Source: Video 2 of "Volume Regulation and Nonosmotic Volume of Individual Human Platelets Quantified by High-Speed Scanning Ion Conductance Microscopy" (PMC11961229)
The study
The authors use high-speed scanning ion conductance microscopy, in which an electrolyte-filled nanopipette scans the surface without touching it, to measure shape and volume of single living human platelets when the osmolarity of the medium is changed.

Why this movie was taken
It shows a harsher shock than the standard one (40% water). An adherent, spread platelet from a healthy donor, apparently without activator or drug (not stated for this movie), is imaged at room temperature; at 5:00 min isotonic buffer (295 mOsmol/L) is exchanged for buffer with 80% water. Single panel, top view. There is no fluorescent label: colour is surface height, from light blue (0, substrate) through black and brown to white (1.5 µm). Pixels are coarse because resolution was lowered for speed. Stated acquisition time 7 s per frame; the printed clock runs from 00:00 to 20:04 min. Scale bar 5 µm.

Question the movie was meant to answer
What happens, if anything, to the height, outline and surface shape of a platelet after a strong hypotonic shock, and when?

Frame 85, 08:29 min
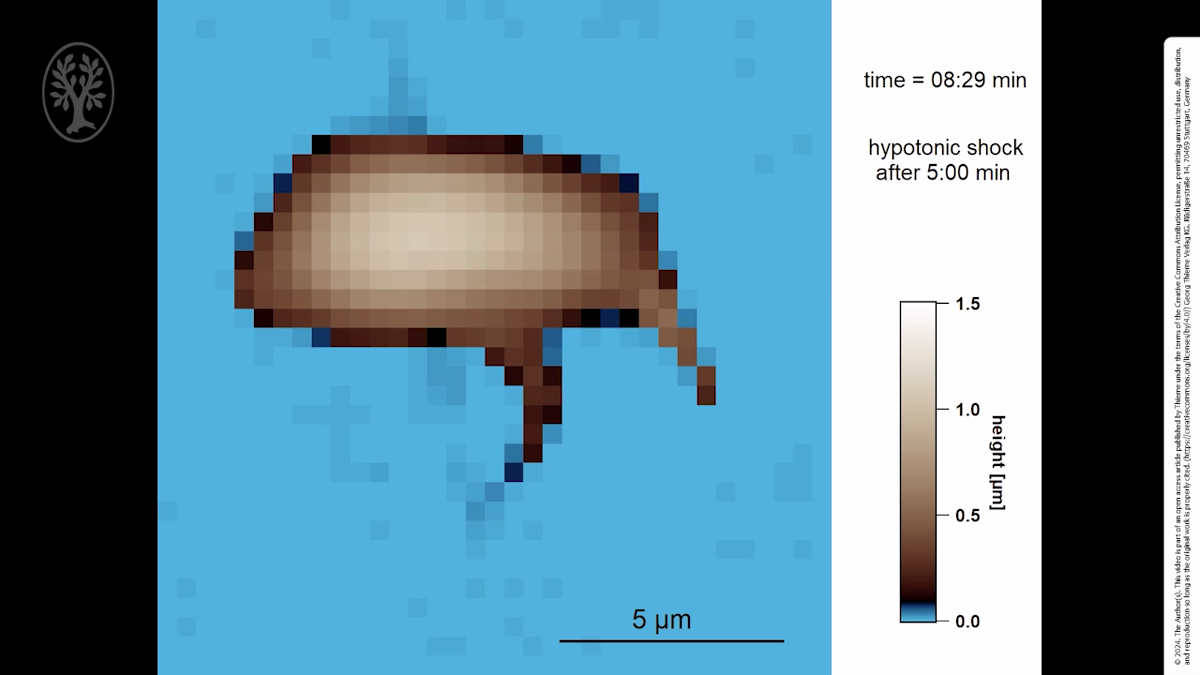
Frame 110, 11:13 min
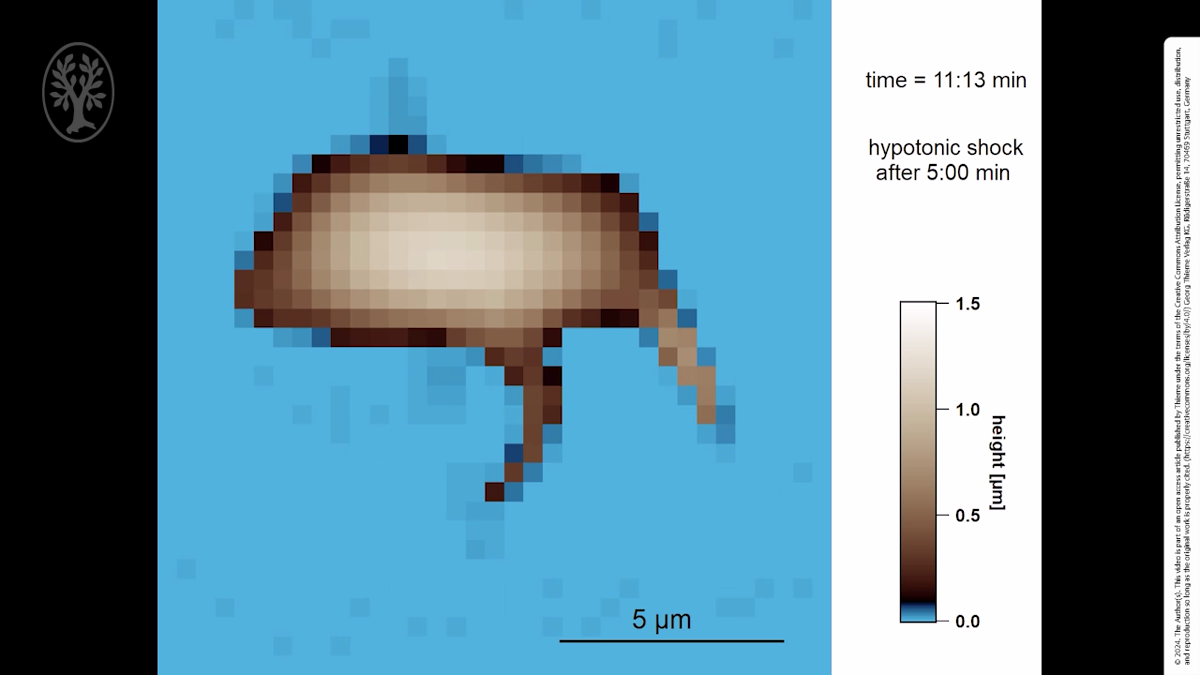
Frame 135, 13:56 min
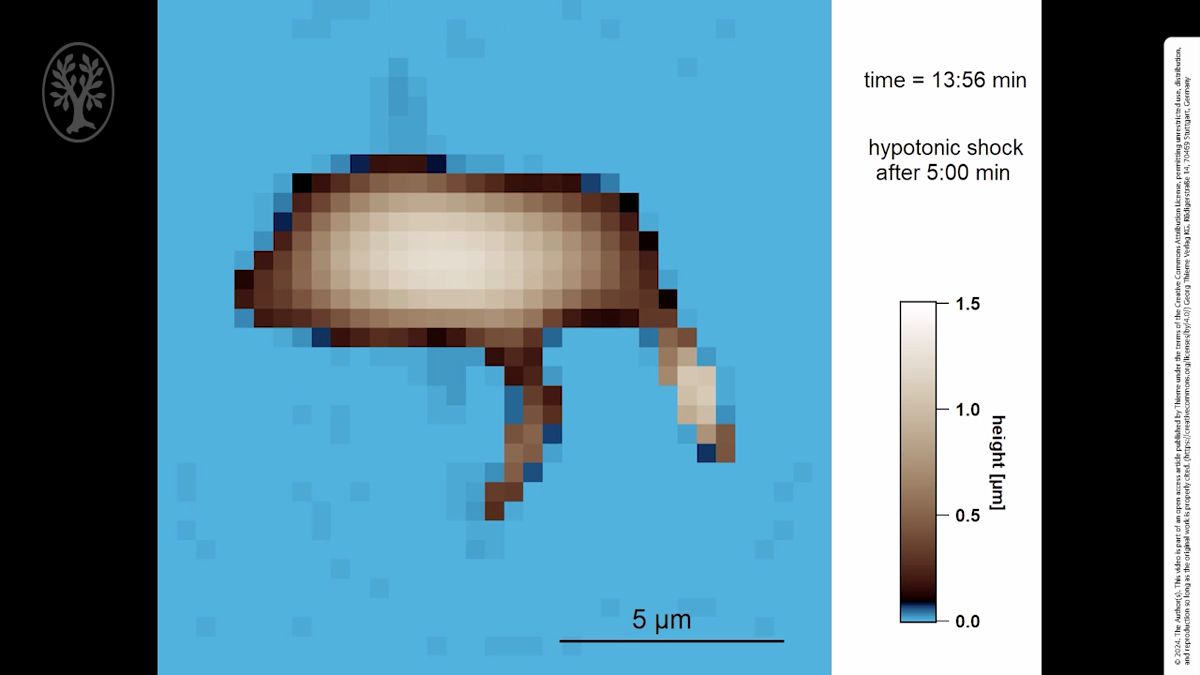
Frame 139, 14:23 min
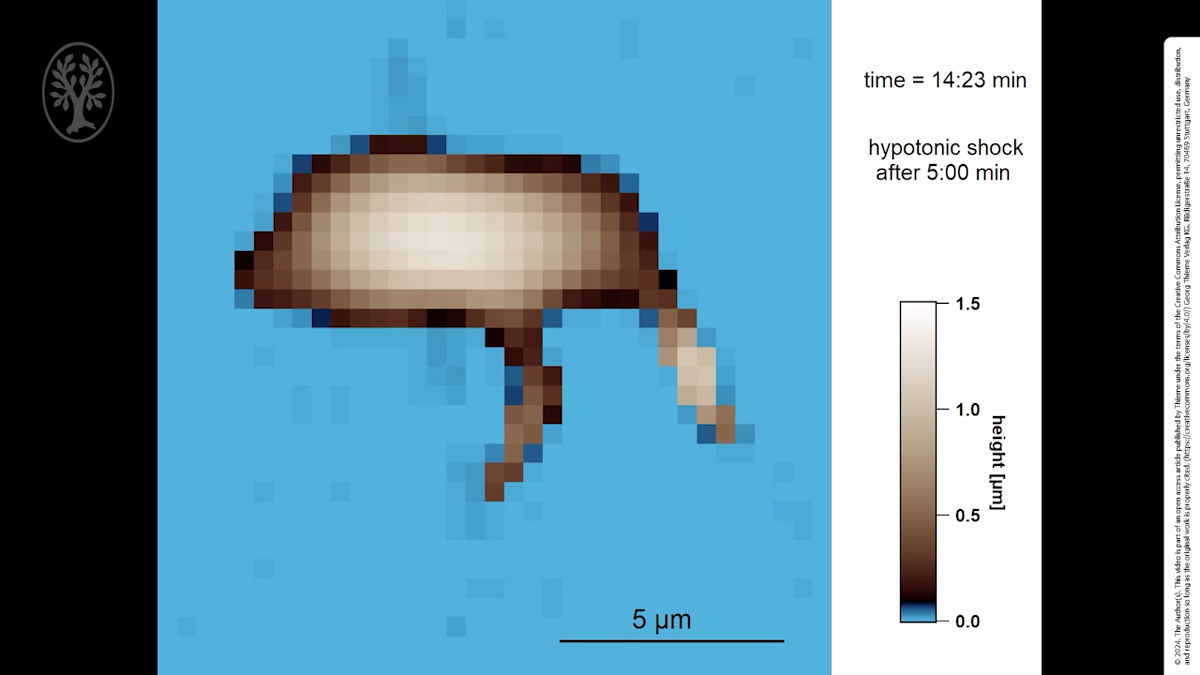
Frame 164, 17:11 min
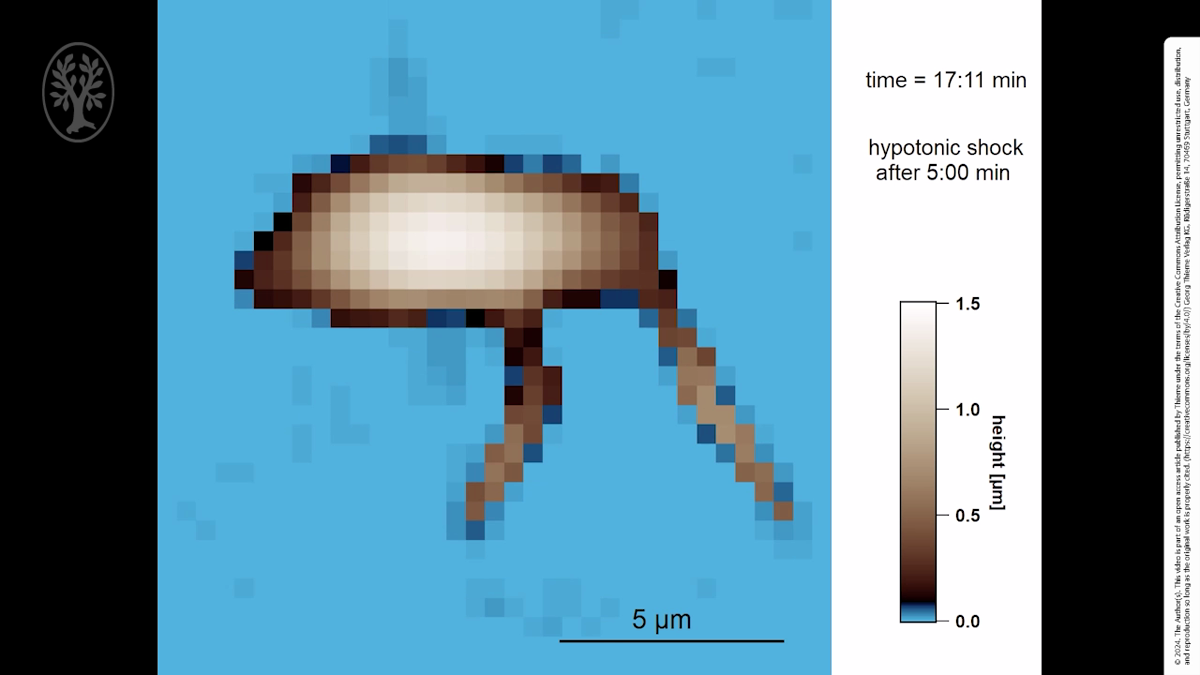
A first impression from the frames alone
A bulge forms beyond a neck, then spreads outward while the process lengthens at nearly constant volume. Frames: the outer part rises to a knob of about 1.1 µm beyond a lower neck by 13:01. From 14:50 the knob falls to about 0.7 µm while the raised process lengthens by about 2 µm, its volume staying near 2 µm³. Inference: this looks like a fluid bolus held by a neck and then converted to length, with a tube extending from an inflated membrane reserve. It is unlike ordinary filopodial growth, in which a thin tip extends from the base. Content moves away from the body rather than draining back. Internal pressure, actin pushing or a pearling-type tension instability are all possible, and lifting off the substrate could mimic part of the height. A freely lifted rod would usually shorten in projection and shift from scan to scan, neither of which is seen.

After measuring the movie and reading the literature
One platelet arm lengthens while keeping its volume
In one arm of one platelet after a strong water shock, a bulge 1.1 µm high formed and then sank while the arm doubled in length and its measured volume stayed near 2 femtolitres; two other arms examined gained volume as they lengthened.

The deciding test, whether material or force comes from the body, cannot be run on heights alone: there is no cytoskeletal or membrane marker, and the base is never shown closed. The test that could be run, repetition, went against a general claim. Constant-volume lengthening occurs in 1 of 3 processes measured; the second process of this platelet and the one in Video 3 gain volume as they extend.

Within the one process, the observation is sound. After 80% water, the thin corner process filled from the swollen body: between 10:13 and 12:31 it gained 1.00 fL while the body lost 0.96 fL and the whole cell stayed near 23 fL. Its highest point reached 1.12 µm at 13:29. From 14:23 the knob sank, its highest point moved outward, and the process lengthened from 3.5 to 5.7 µm by 17:11 and 7.5 µm by 20:04. Apparent volume did not change (2.02 to 2.04 fL, slope -0.002±0.024 fL/min). If the base is cut off, the remainder rises from 1.53 to 1.87 fL, as outward movement would give but as slow inflow would too.

One part of the first reader's mechanism fails. The process lengthened at about 0.6 µm/min before the knob peaked, about 0.3 around the peak and 0.65 after, so elongation was not started by release of a held bolus. The early 'neck' is only the low join with the body.

The movie holds 46 distinct scans about 27 s apart and the process is one to three pixels wide. Simulated sampling scatter is 3-5% of volume, too small to hide a doubling. Height-to-width ratios fit a solid body on the dish better than a thin arched rod; a thicker rod with a small gap is not excluded.

The authors report filopodium formation at 80% water and suggest apoptosis; Supplementary Fig. S3F shows a thick outer part and thin base. They do not describe the knob or process volume in what I read. The nearest opened paper shows faster, junction-based hypotonic bulges on retraction fibres. What remains new is a single late bulge spreading along an unbranched platelet process.

I conclude that net content was nearly fixed in this process (about 60%, inferred). Ongoing cytoskeletal extension that thins a bulge is at least as good an account of the force as pressure or tension. More cells, an actin or microtubule marker, and bleaching of a cytosolic dye across the base would decide.

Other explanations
(1) Ongoing actin- or microtubule-driven tip extension that happens to thin an earlier bulge: about 50% as driver. For: lengthening rate is similar before and after the bulge. Against: nothing; untested.
(2) Pressure or membrane tension as driver: about 20%. For: hypotonic bulging of thin tubes is known. Against: those bulges develop in tens of seconds and go in 3-5 min; this one peaks about 8.5 min after the shock.
(3) Constant volume by balanced inflow and loss or by chance: about 25%. For: two other processes gain volume. Against: flat for 13 scans.
(4) Lifted or arched rod giving the knob: about 15%. For: SICM sees only the top surface; a 0.7 µm rod, or broadening of 0.2 µm, is not well excluded. Against: a 0.55 µm rod arched to 1.1 µm gives height/diameter 1.17-1.28 with 0-0.1 µm broadening; observed 1.01-1.05. Flattening an arch adds only about 0.3 µm (geometric inference).
(5) Pixel or pipette-broadening artefact: under 10%. Simulated sampling scatter 3-5% of volume; absolute volume may be tens of per cent too high.
Rivals 1 and 2 concern force and can coexist with the fixed-content reading.

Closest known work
NEAREST, opened: PMC11900186 (passages read). Hypotonic medium makes micron-sized bulges on retraction fibres of L929 cells within tens of seconds, mostly (over 80%) at three-way junctions, gone after 3-5 min; explained by membrane tension. Same: transient bulge on a thin process after hypotonic shock. Left as new: a late bulge on an unbranched platelet process that spreads outward while the process lengthens at near-constant apparent volume, n=1.
Opened, passages read: PMC7472438 and PMC6012506, water entry, swelling, ballooning and filopodia in platelets; no such spreading bulge in those passages. PMC11961229, source.
Not opened (search abstracts only): PMC6391022, bleb filling by movement of cytoplasm within the cell at constant total volume; PMC11706780, osmolarity-sensitive axon pearls; PMC5500533, fast SICM of spread thrombin-treated platelets.

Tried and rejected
My earlier statement that elongation speeds up when the knob collapses: withdrawn; rates before and after are similar within error. 'Little lengthening during filling': withdrawn; it reflected a one-row alignment change, and with one alignment the process lengthened by about 1 µm. Body loss of 1.8 fL from 9:47: replaced by 0.96 fL within one alignment. Constant volume as a general rule: rejected, 1 of 3 processes. Stated 7 s interval: distinct scans are about 27 s apart. A separate mid-process neck at 13:01: rejected. Thin arched rod as sole cause: disfavoured. First volume window for the second process cut off its tip; remeasured.

